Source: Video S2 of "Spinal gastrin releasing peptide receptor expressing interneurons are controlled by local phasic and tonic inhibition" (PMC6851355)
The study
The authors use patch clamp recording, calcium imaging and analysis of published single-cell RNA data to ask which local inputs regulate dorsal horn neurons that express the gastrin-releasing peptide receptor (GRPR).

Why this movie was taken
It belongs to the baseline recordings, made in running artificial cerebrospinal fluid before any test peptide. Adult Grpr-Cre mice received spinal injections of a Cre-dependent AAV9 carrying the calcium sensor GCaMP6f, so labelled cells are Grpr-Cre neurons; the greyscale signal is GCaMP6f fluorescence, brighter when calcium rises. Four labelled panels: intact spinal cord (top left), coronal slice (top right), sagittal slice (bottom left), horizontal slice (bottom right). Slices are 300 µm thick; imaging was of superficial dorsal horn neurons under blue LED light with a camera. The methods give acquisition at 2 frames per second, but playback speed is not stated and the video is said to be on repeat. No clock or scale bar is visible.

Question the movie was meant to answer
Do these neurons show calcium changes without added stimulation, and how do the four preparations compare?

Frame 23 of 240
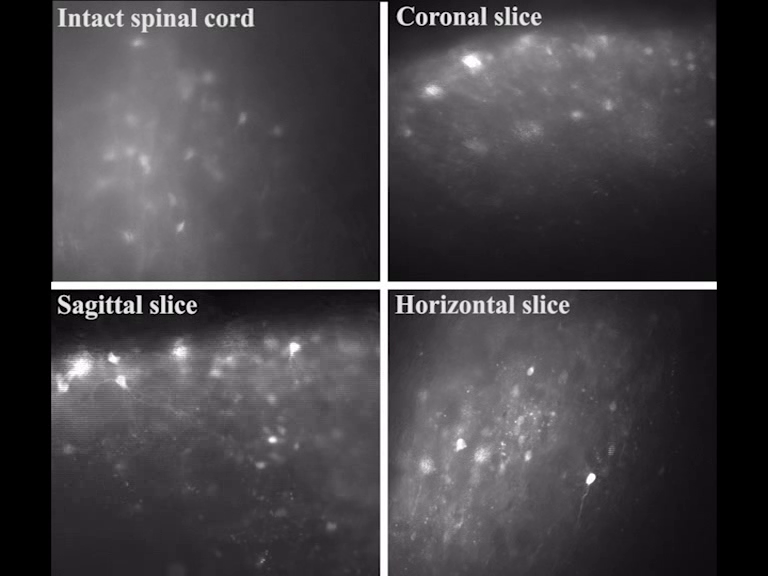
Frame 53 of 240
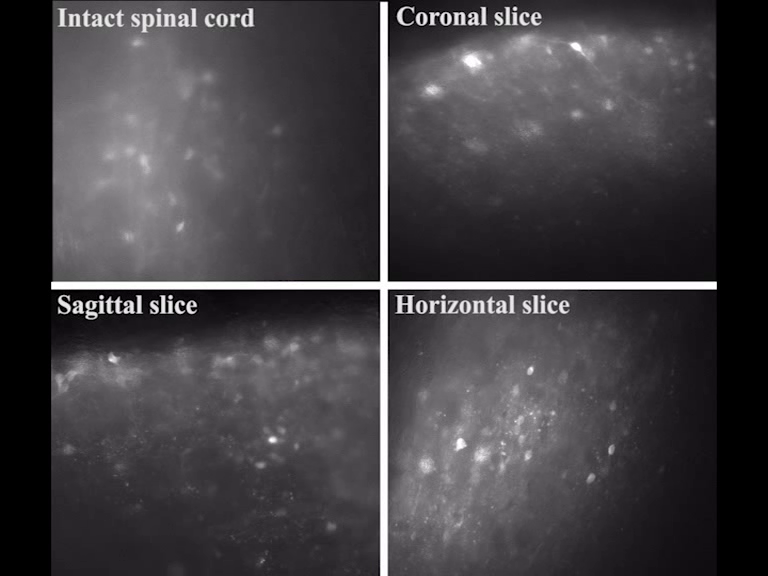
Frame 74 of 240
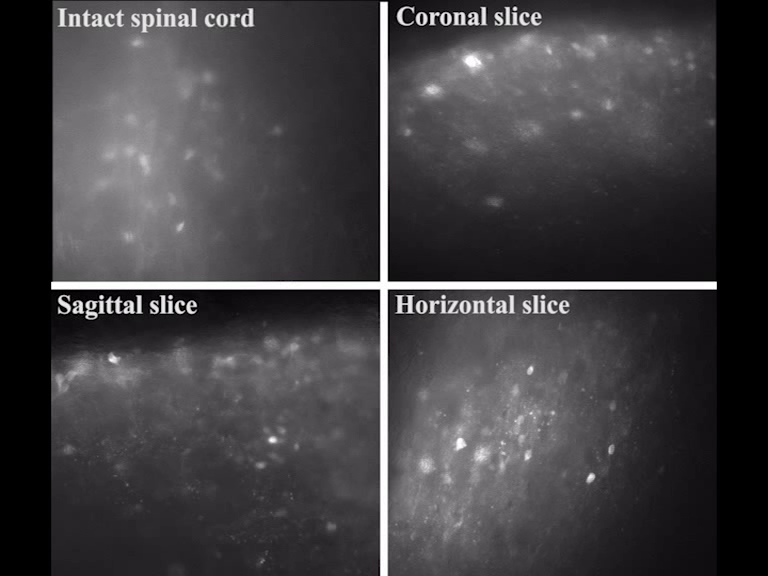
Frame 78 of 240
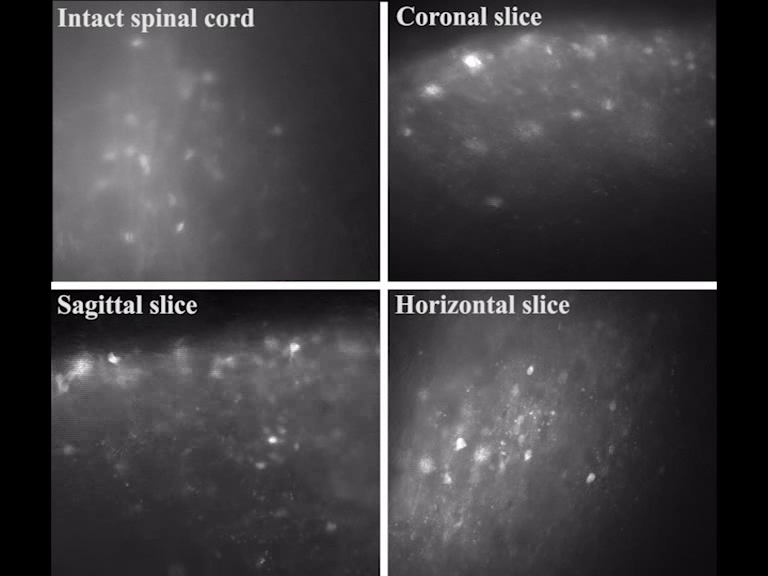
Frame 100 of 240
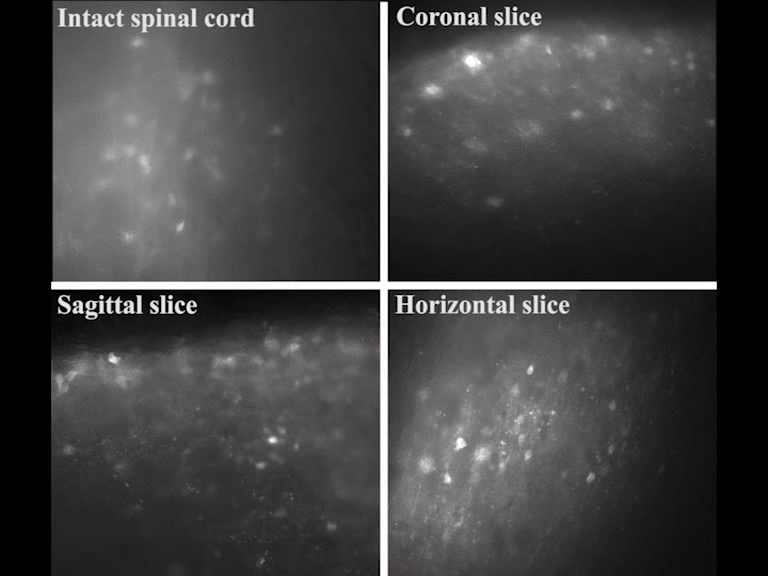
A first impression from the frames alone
The same superficial GRPR neurons fire together repeatedly without stimulation. Separated somata along the edge jump within one or two frames near 22, 76, 102, 145, 163, 197 and 239, with neurites and neuropil filling. The deeper bright soma stays flat and the other panels do not change, so it is neither a flash nor a focus shift. The background asks only whether single neurons are spontaneously active; a recurrent ensemble goes beyond that. Known from other work: GRPR neurons are glutamatergic and synaptically interconnected. Inferred: shared synaptic drive, mutual excitation or electrical coupling. Only the sagittal field shows it, which may reflect preserved rostrocaudal wiring or simply one active slice.

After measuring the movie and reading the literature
Itch-circuit neurons repeatedly light up together unprompted
In one unstimulated sagittal slice of mouse spinal cord, 6 to 13 of 21 bright near-surface spots labelled in Grpr-Cre (itch-related) nerve cells brightened together in each of seven bursts over roughly five minutes, which no text we read in the paper mentions.

What cannot be tested comes first. No blocker was applied, only one sagittal slice is shown, and the supplementary figure that plots sagittal traces could not be opened. So cause and generality are open.

What is seen is solid but narrower than first written. In the sagittal slice the dorsal band brightens seven times, quickly, and fades over a few frames. Cell bodies and dendrites are resolved in the difference maps, along with a superficial haze. Choosing spots by brightness alone, 6 to 13 of 21 superficial ones join each burst, 11 of 21 join at least four, and only two join all seven. Five never join. Of 16 deep bright spots, one joins once.

Scattered light matters. Cell-free rows rise a little, and 21% of random positions between cells also pass in four or more bursts. But bright spots pass at 52%. Nine well separated somata, chosen because active, correlate at 0.68 after local subtraction, against 0.07 for shuffled traces and 0.28 for the top 1% of random-position sets. The unbiased set gives a modest 0.18. The brightest deep soma barely changes, and the tissue is still.

Membership varies: two right-hand cells respond strongly mainly in two bursts, and one neuron has independent plateaus. The horizontal panel has one small co-activation of about three neighbours; coronal and intact panels have none. Video S1 passed the same test twice, for reasons that look like one elongated cell and an image jump.

Matching coronal traces to Figure 4i gives about 1.2 s per frame (inferred), so bursts come every 20-65 s. Right-hand cells rise first in all seven, by less than one frame, which is too little to call a wave.

The best explanation is a spontaneous excitatory network burst. Published work supplies the means: GRPR cells synapse on one another and are mainly driven by interneurons. The nearest result, PMC9539274, shows population bursts of unidentified dorsal horn neurons in adult mouse slices, about eight times faster. What remains new is an example in Grpr-Cre cells, seen in space, in one slice. Whether these cells start the burst or follow it, and whether cutting made this slice excitable, is untested; the authors raise damage for slice activity generally.

The paper counts active cells and states no synchrony in the text read. In this slice, cells firing as a group would not be independent in such a count.

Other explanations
1. GRPR cells only follow a wider dorsal horn or afferent-linked burst (a sub-form of the above). For: such bursts are known and linked to afferents. Against: nothing in the movie; unlabelled cells are invisible. At least as likely as internal generation.
2. Cut-slice hyperexcitability makes this slice burst. For: the authors suggest damaged dendrites or altered balance for slice activity in general; three other panels lack it. Against: brief events returning to baseline argue against spreading depolarisation, but not against damage as permissive cause. 40-50%, compatible with 1 and with the best explanation.
3. Electrical coupling. For: near-simultaneous rises; connexins matter in a drug-induced neonatal rhythm (PMC4962069, abstract only). Against: no evidence found for adult GRPR cells. About 7%.
4. Optical spread: a few bright cells or neuropil illuminate the rest. For: haze reaches cell-free rows and 21% of random spots pass the participation test. Against: bright superficial spots pass at 52%, nine somata correlate at 0.68 against 0.28 (99%) for random sets, sharp dendrites, deep spots do not pass. It inflates the number of participants; as sole cause about 5%.
5. Unlabelled stimulus, flow or mechanical pulse. For: not excluded. Against: stated baseline, irregular intervals, no movement. About 5%.

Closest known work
Nearest opened: PMC9539274. Adult mouse horizontal cord slices; extracellularly recorded dorsal horn neurons fire in spontaneous population bursts at 0.19 Hz, depressed by picrotoxin. Same: spontaneous synchrony in superficial dorsal horn slices. Differs: cells not genetically identified, roots attached, about 8 times faster, no imaging. Left as new: an example in Grpr-Cre-labelled cells, with the spatial layout along a sagittal slice, in one slice.
PMC12206439 (opened): neonatal slices, coordinated firing modulated by afferents.
PMC9756441 (opened): GRPR-GRPR synapses; no synchrony in the passages read.
PMC10742631 (opened): excitatory inputs to GRPR cells; none on synchrony in the passages read.
PMC6021406 (opened): spontaneous patterns of single superficial neurons; cites more synchronous firing after nerve injury.
PMC4962069 (abstract only): 4-AP rhythm and connexins, neonatal rat.
PMC6616317 (abstract only): baseline GRP-to-GRPR coupling is too weak for suprathreshold excitation; a caution.

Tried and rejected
Flash, focus, drift: rejected. Panel cross-talk or compression: rejected. Scatter as sole cause: disfavoured, but random-spot control shows it, or out-of-focus neurites, inflates counts. My first headline, 'about a dozen or more cells, 12-18 of 22', was activity-selected; narrowed to 6-13 of 21 spots. 'Same neurons every time': narrowed, 2/21 unbiased spots and 4/9 chosen somata join all seven. Right-to-left wave: not claimed. Dark spot near x112, y358: not shown to be inhibition; nearby ROI rises. S1 synchrony: set aside. Fig. S2 not available.

